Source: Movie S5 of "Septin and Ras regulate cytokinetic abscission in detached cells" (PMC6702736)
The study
The authors ask how loss of integrin-mediated adhesion affects the end of cell division, and what happens to the cells in the following cell cycle. They compare human BJ fibroblasts (hTERT-immortalized, non-transformed), BJ cells expressing SV40 large T antigen (BJ-LT), and BJ-LT cells also expressing oncogenic HRas.

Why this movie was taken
It is one of the live recordings of BJ-LT cells without adhesion, a second example alongside Movie S4. Mitotic cells were collected by shake-off and kept in ultra-low attachment wells in medium with 1.2% methylcellulose, which limits aggregation. Single panel, transmitted light (the methods say phase contrast), greyscale; no fluorescent marker is mentioned for this movie. The red arrow in the first frame marks the cell to follow, which the caption calls cytokinetic. The printed clock runs from 0 to about 42 h 19 min over 170 frames, so about 15 min per frame. Scale bar 20 µm.

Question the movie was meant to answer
What happens to the shape and division of a BJ-LT cell held in suspension over about 42 h?

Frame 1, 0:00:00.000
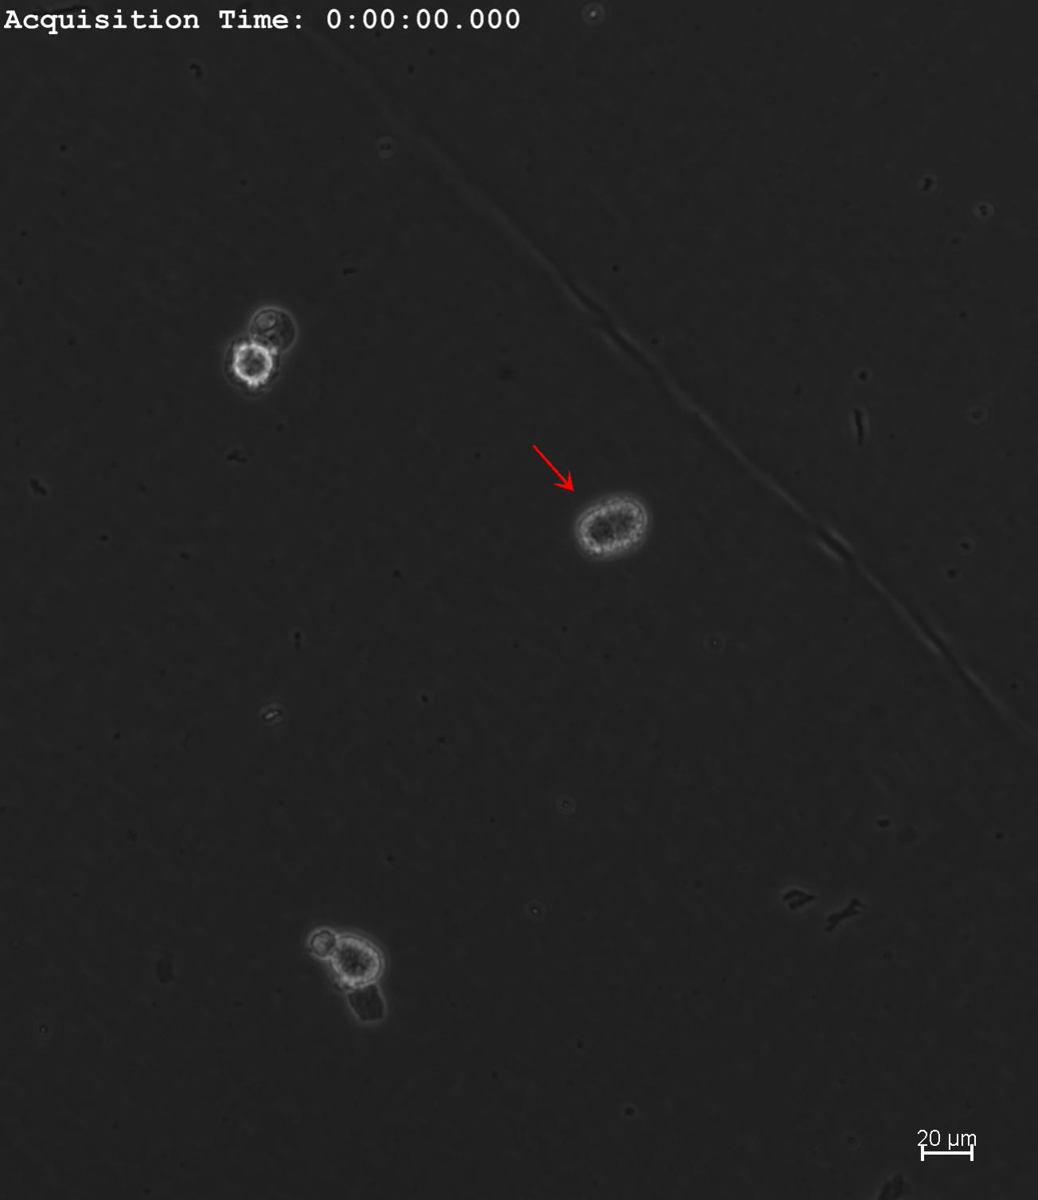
The arrowed cell is a BJ-LT fibroblast at the end of mitosis, suspended in methylcellulose with no substrate for its integrins. Normally, an actomyosin ring under the membrane draws the cortex inward between the separated chromosome sets, leaving daughters joined by a midbody bridge. ESCRT-III then cuts that bridge. In BJ fibroblasts, the furrow ingresses with or without anchorage, but in suspension it stops narrowing at about 5 µm and ESCRT recruitment is impaired (PMC5058720). SV40 large T inactivates p53 and the Rb family. Fibroblast lines carrying it lack the suspension-induced G1 arrest of hTERT-only BJ cells (PMC3741384), so this cell can probably enter another cycle even if division fails. The movie asks what shape and division such a cell achieves without adhesion.

At time zero, the cell is one smooth oval, roughly 28 by 22 µm, with a granular rim of cytoplasm around two darker areas lying along its long axis. These are probably the two separated chromosome sets or re-forming nuclei, although phase contrast without a DNA marker cannot prove it. No deep furrow is visible, but ingression need not be only starting: in methylcellulose, lobes already divided by a furrow can press together until the cleft is hidden (PMC3741384). A relaxed furrow is also possible. The other cells are also rounded, as expected without adhesion, and some touch smaller or dimmer bodies that may be dying cells or fragments.

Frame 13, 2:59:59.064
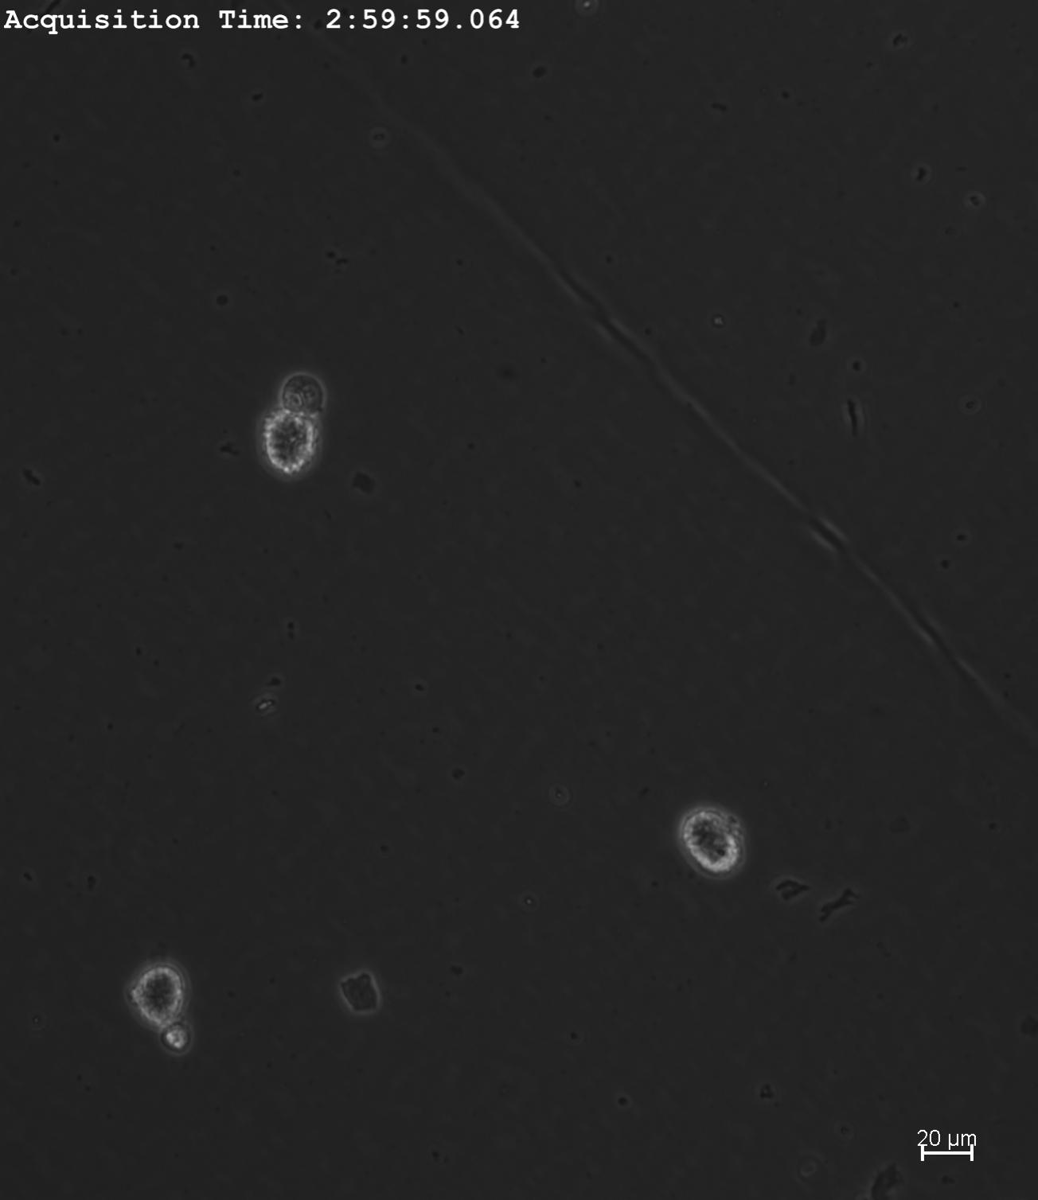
The arrowed cell remains one compact body for three hours and does not resolve into two separate daughters, but its division plane keeps reappearing. The cell has two lobes and a waist at 1 h. At 1 h 30 min it is clearly bilobed, with shallow notches on opposite sides and a band between them. Half an hour later its outline is nearly round, yet at 2 h 15 min a cleft again crosses it, with notches at both ends. At 3 h it is a single oval with no visible cleft.

A furrow that has formed and stays put, seen from changing angles, explains this return best: the cell tumbles as it drifts about 130 µm, and the lobes may press together closely enough to hide the boundary. Regression, merging the halves into one binucleate body, would be expected to remove the cleft for good, although partial relaxation cannot be excluded. The drift is probably passive, since the cell has no substrate to crawl on. Either way, the daughters have no anchorage from which to pull apart.

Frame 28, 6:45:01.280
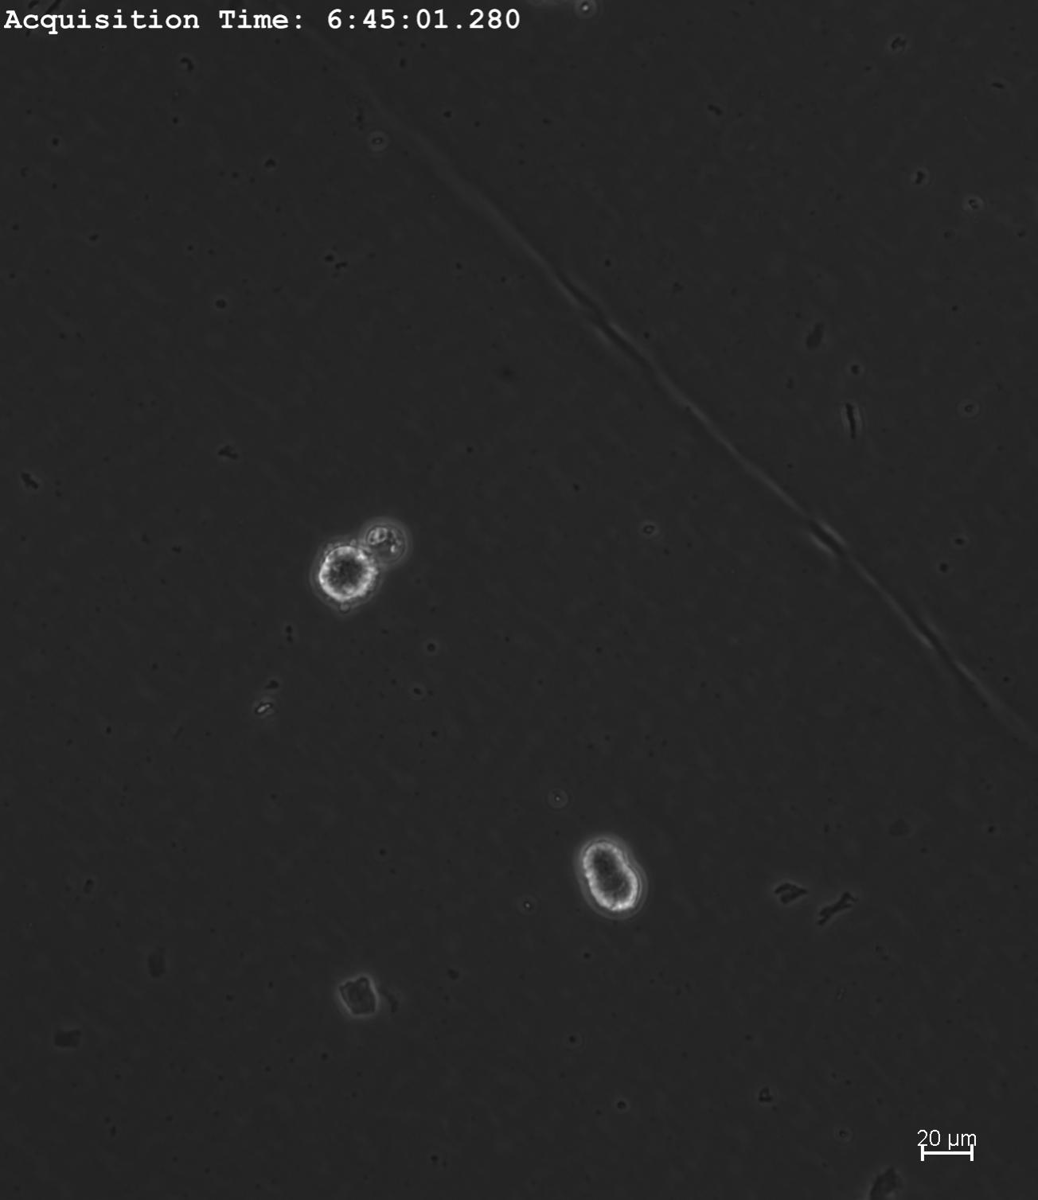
The arrowed cell has still not produced two separate daughters nearly seven hours after recording began, well beyond the two to three hours in which about 90% of adherent BJ fibroblasts complete cytokinesis (PMC5058720). Its outline goes from oval to nearly round at about 4 h 15 min. It is indented at 5 h, oval again by 5 h 30 min, and now elongated to about 30 by 20 µm with a shallow waist. The dark interior seems to continue through that waist, but phase contrast through two lobes pressed together could look the same, so it does not show a shared cytoplasm.

The returning indentation weakens the idea that the furrow relaxed once and for all. A lasting two-lobed body tumbling between side-on and end-on views explains the sequence best, although renewed cortical contraction could contribute. Two nuclei in joined lobes are probable, not shown. The neighbour stays in contact with its dimmer, granular companion, while the third cell drifts out of view, so its outcome cannot be followed.

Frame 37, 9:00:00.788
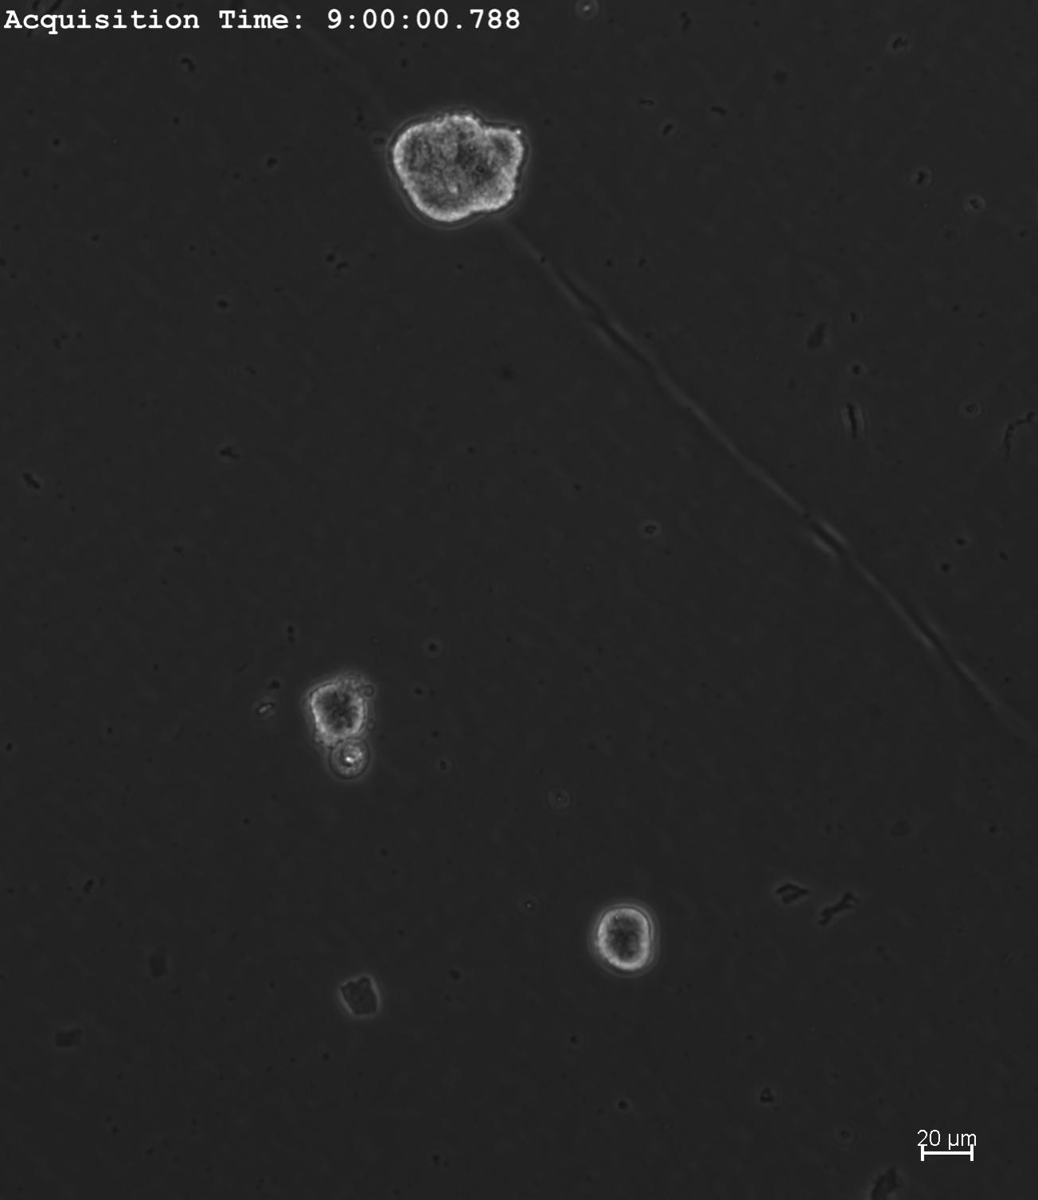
The arrowed cell still has not separated into two daughters at nine hours, but it briefly stretches. It loses its waist by 7 h, looks round at 7 h 30 min, is elongated again to about 28 by 19 µm at 8 h and round at 8 h 30 min. Fifteen minutes later it is a peanut about 36 µm long, with a waist between two lobes and a faint fringe around one end. It is now a short oval of about 26 by 22 µm. The stretch is longer than earlier side-on views, so tumbling is not the whole story: the lobes probably moved apart slightly and settled back, or one end bulged as a bleb. No clear cleft crosses the 8 h view, but closely apposed lobes could hide it.

The neighbour shows that bodies turn in this medium: its companion moves from one side, across it, to the opposite side within about two hours. This favours tumbling for most of the other changes. The companion ends smaller with a bright granular core, so it is probably dying, while small blebs ring the neighbour. A lobed body about 50 µm wide drifts in, probably a cell aggregate held by cell–cell adhesion.

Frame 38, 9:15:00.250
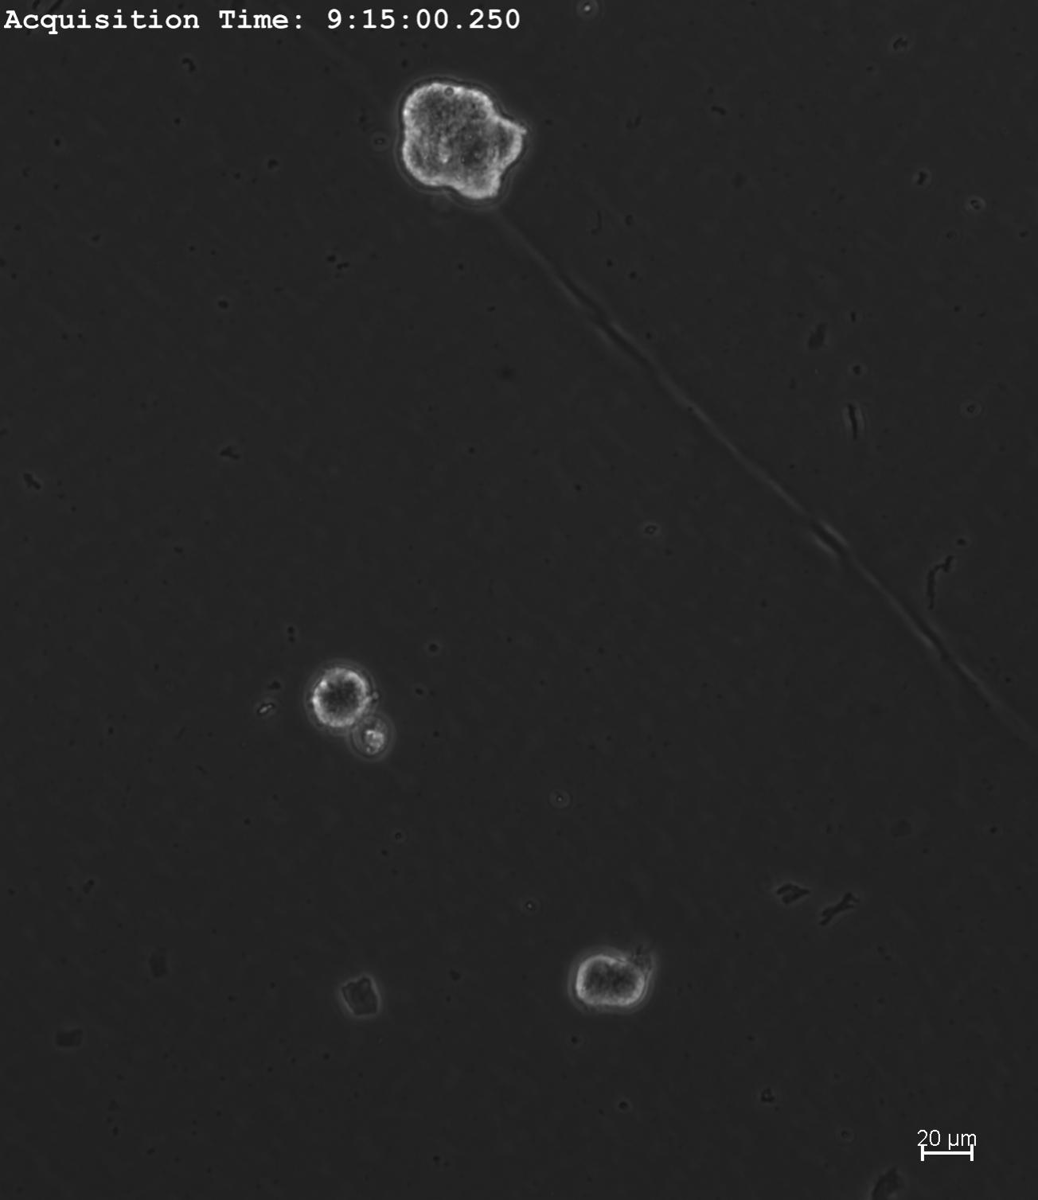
The arrowed cell remains undivided, but its surface is active: a faint, granular fringe a few micrometres wide projects from one corner, where there was none 15 minutes earlier, although a similar one capped an end at 8 h 45 min. This is probably a cluster of blebs or a small ruffle, where cytoplasm pushes out membrane that is weakly held by the actomyosin cortex. With no substrate to bind, such a protrusion cannot become a stable attachment. The body is again about 30 by 20 µm, with its long axis turned roughly a quarter-turn. No cleft crosses it, but one flank is shallowly dented and the dark interior is paired. That fits tumbling of a two-lobed cell better than new furrowing, although cortical contraction could also contribute.

The neighbour changes from an angular outline fringed with blebs to a nearly smooth sphere, with only one or two small blebs left. Such rapid loss suggests reversible blebbing in a contractile, living cell rather than progressive fragmentation. Its rounding alone does not show mitotic entry. The large aggregate also reshapes its lobes, by rotation, cell movement or both.

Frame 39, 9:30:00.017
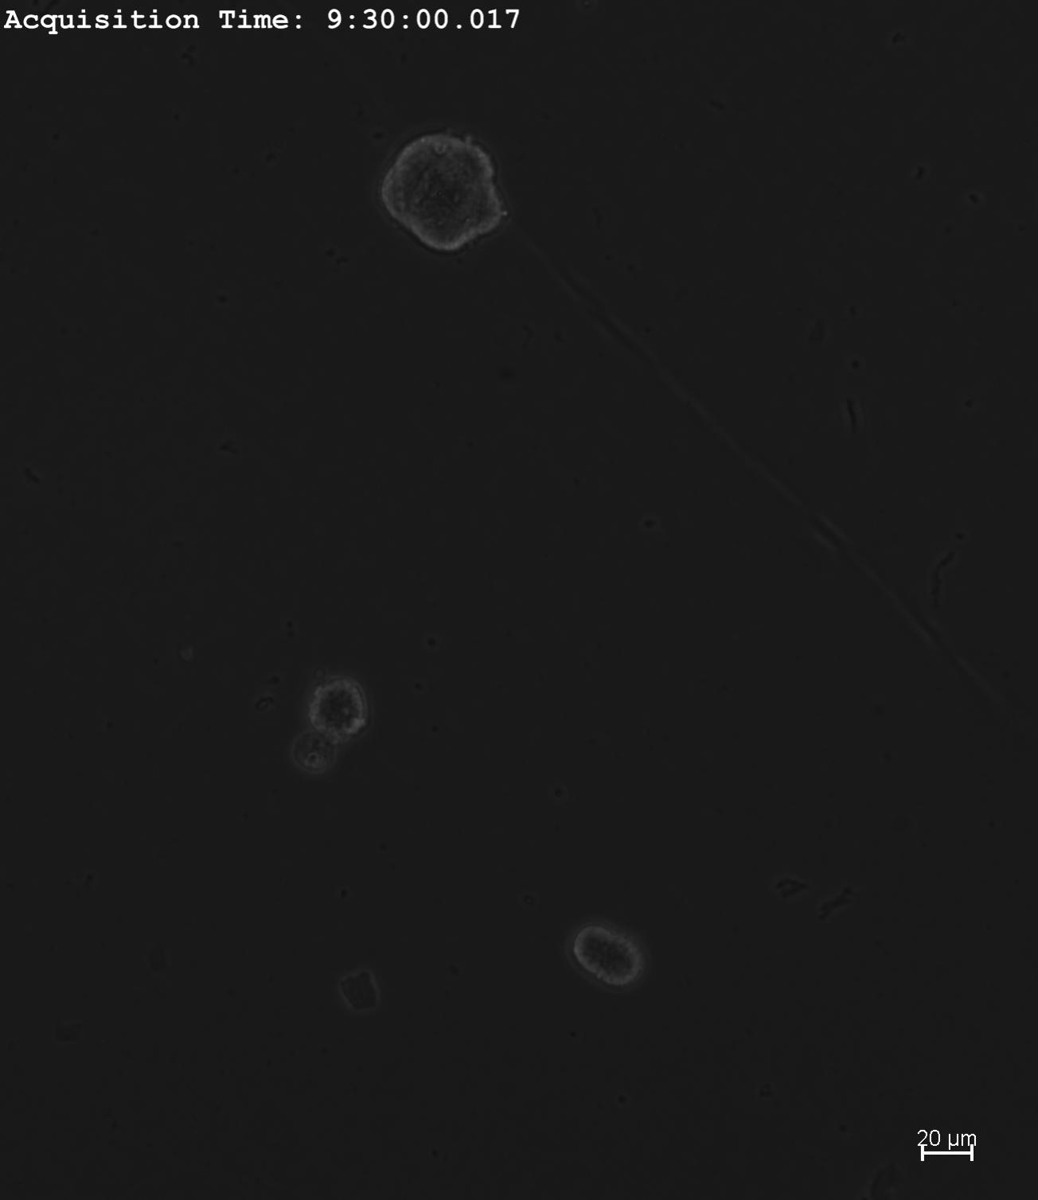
The arrowed cell is still a single body, and its surface activity was short-lived: the granular fringe seen 15 minutes ago is no longer visible around an oval of about 28 by 20 µm. Blebs typically retract within minutes once actin and myosin reassemble under the bulged membrane, so this fits a transient protrusion by a living cell, although tumbling or the dimmer image could also have hidden it. The long axis has tilted while the dimensions changed little, and a shallow notch lies in each flank. That again favours rotation of a lasting two-lobed shape over new furrowing.

The neighbour's companion swings to its other lower side without detaching, so the pair probably turns as a unit. The aggregate loses its deep notches and becomes a rounder mass, through compaction by cell–cell adhesion and cortical tension, or through rotation. It shifts about 20 µm while the long thread stays put, so the thread is probably not a cell process. Cells and background dim together, so the fading does not indicate death.

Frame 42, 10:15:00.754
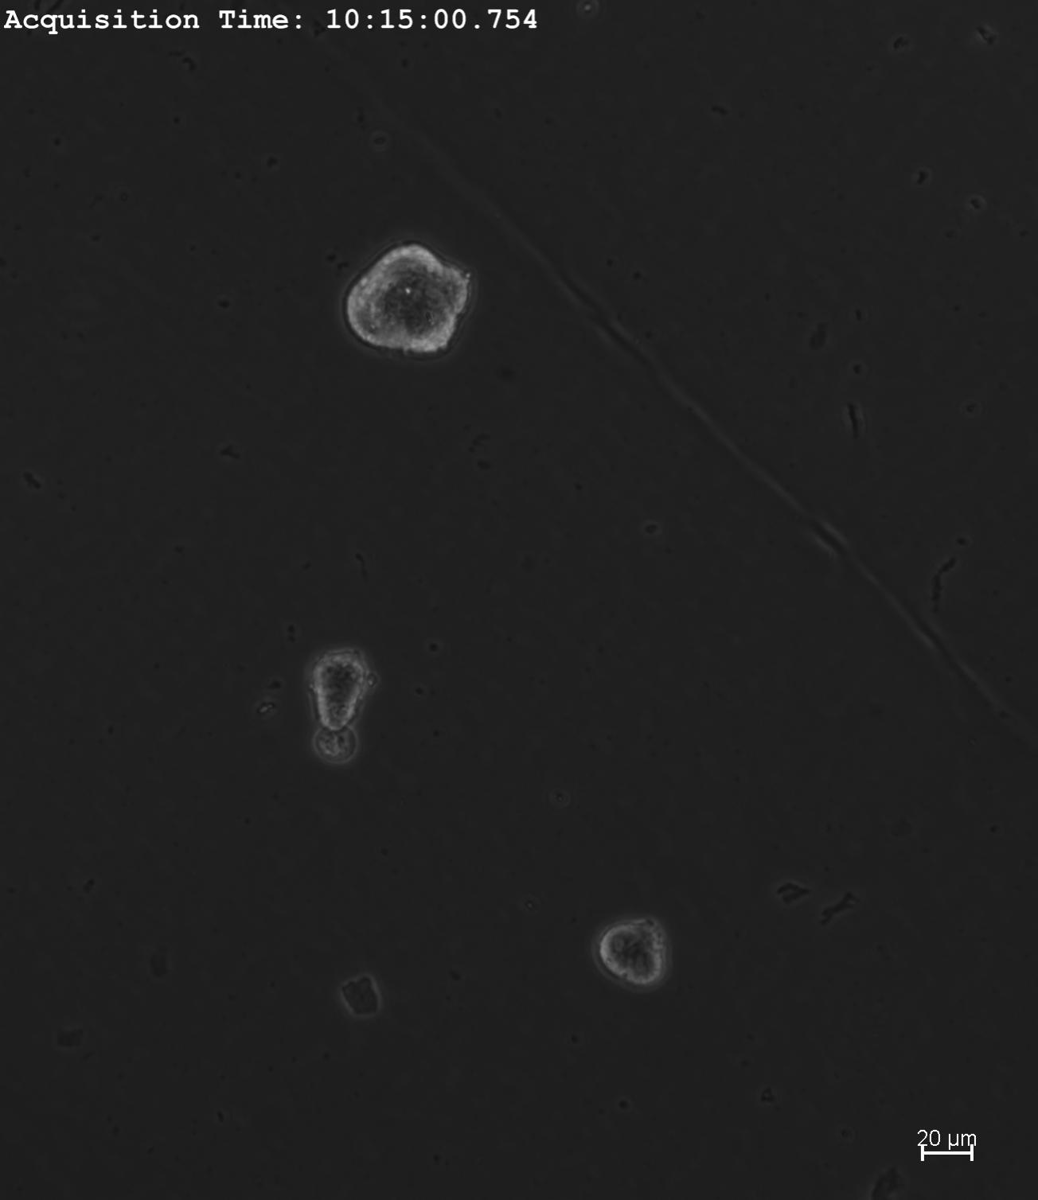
The arrowed cell still forms one body, but it is changing shape rather than merely turning. The shallowly waisted oval broadens by 9 h 45 min, dents on one side at 10 h and is now a D-shaped body about 25 µm in both directions, with a rough, flattened side. A simple 28 by 20 µm oval turned end-on would look smaller, not broader. My earlier preference for passive rotation was therefore too strong: the cortex is probably also contracting and relaxing unevenly, unless the body is flattened or lobed in depth. The dent does not cross the cell, so it is not evidence of renewed cytokinesis.

The neighbour is round until 10 h, then within 15 minutes becomes a pear tapering toward its companion. Actomyosin polarisation or traction at their contact could do this, as could rotation. The aggregate stays cohesive but angular as it drifts clear of the thread, supporting the view that the thread is not its process.

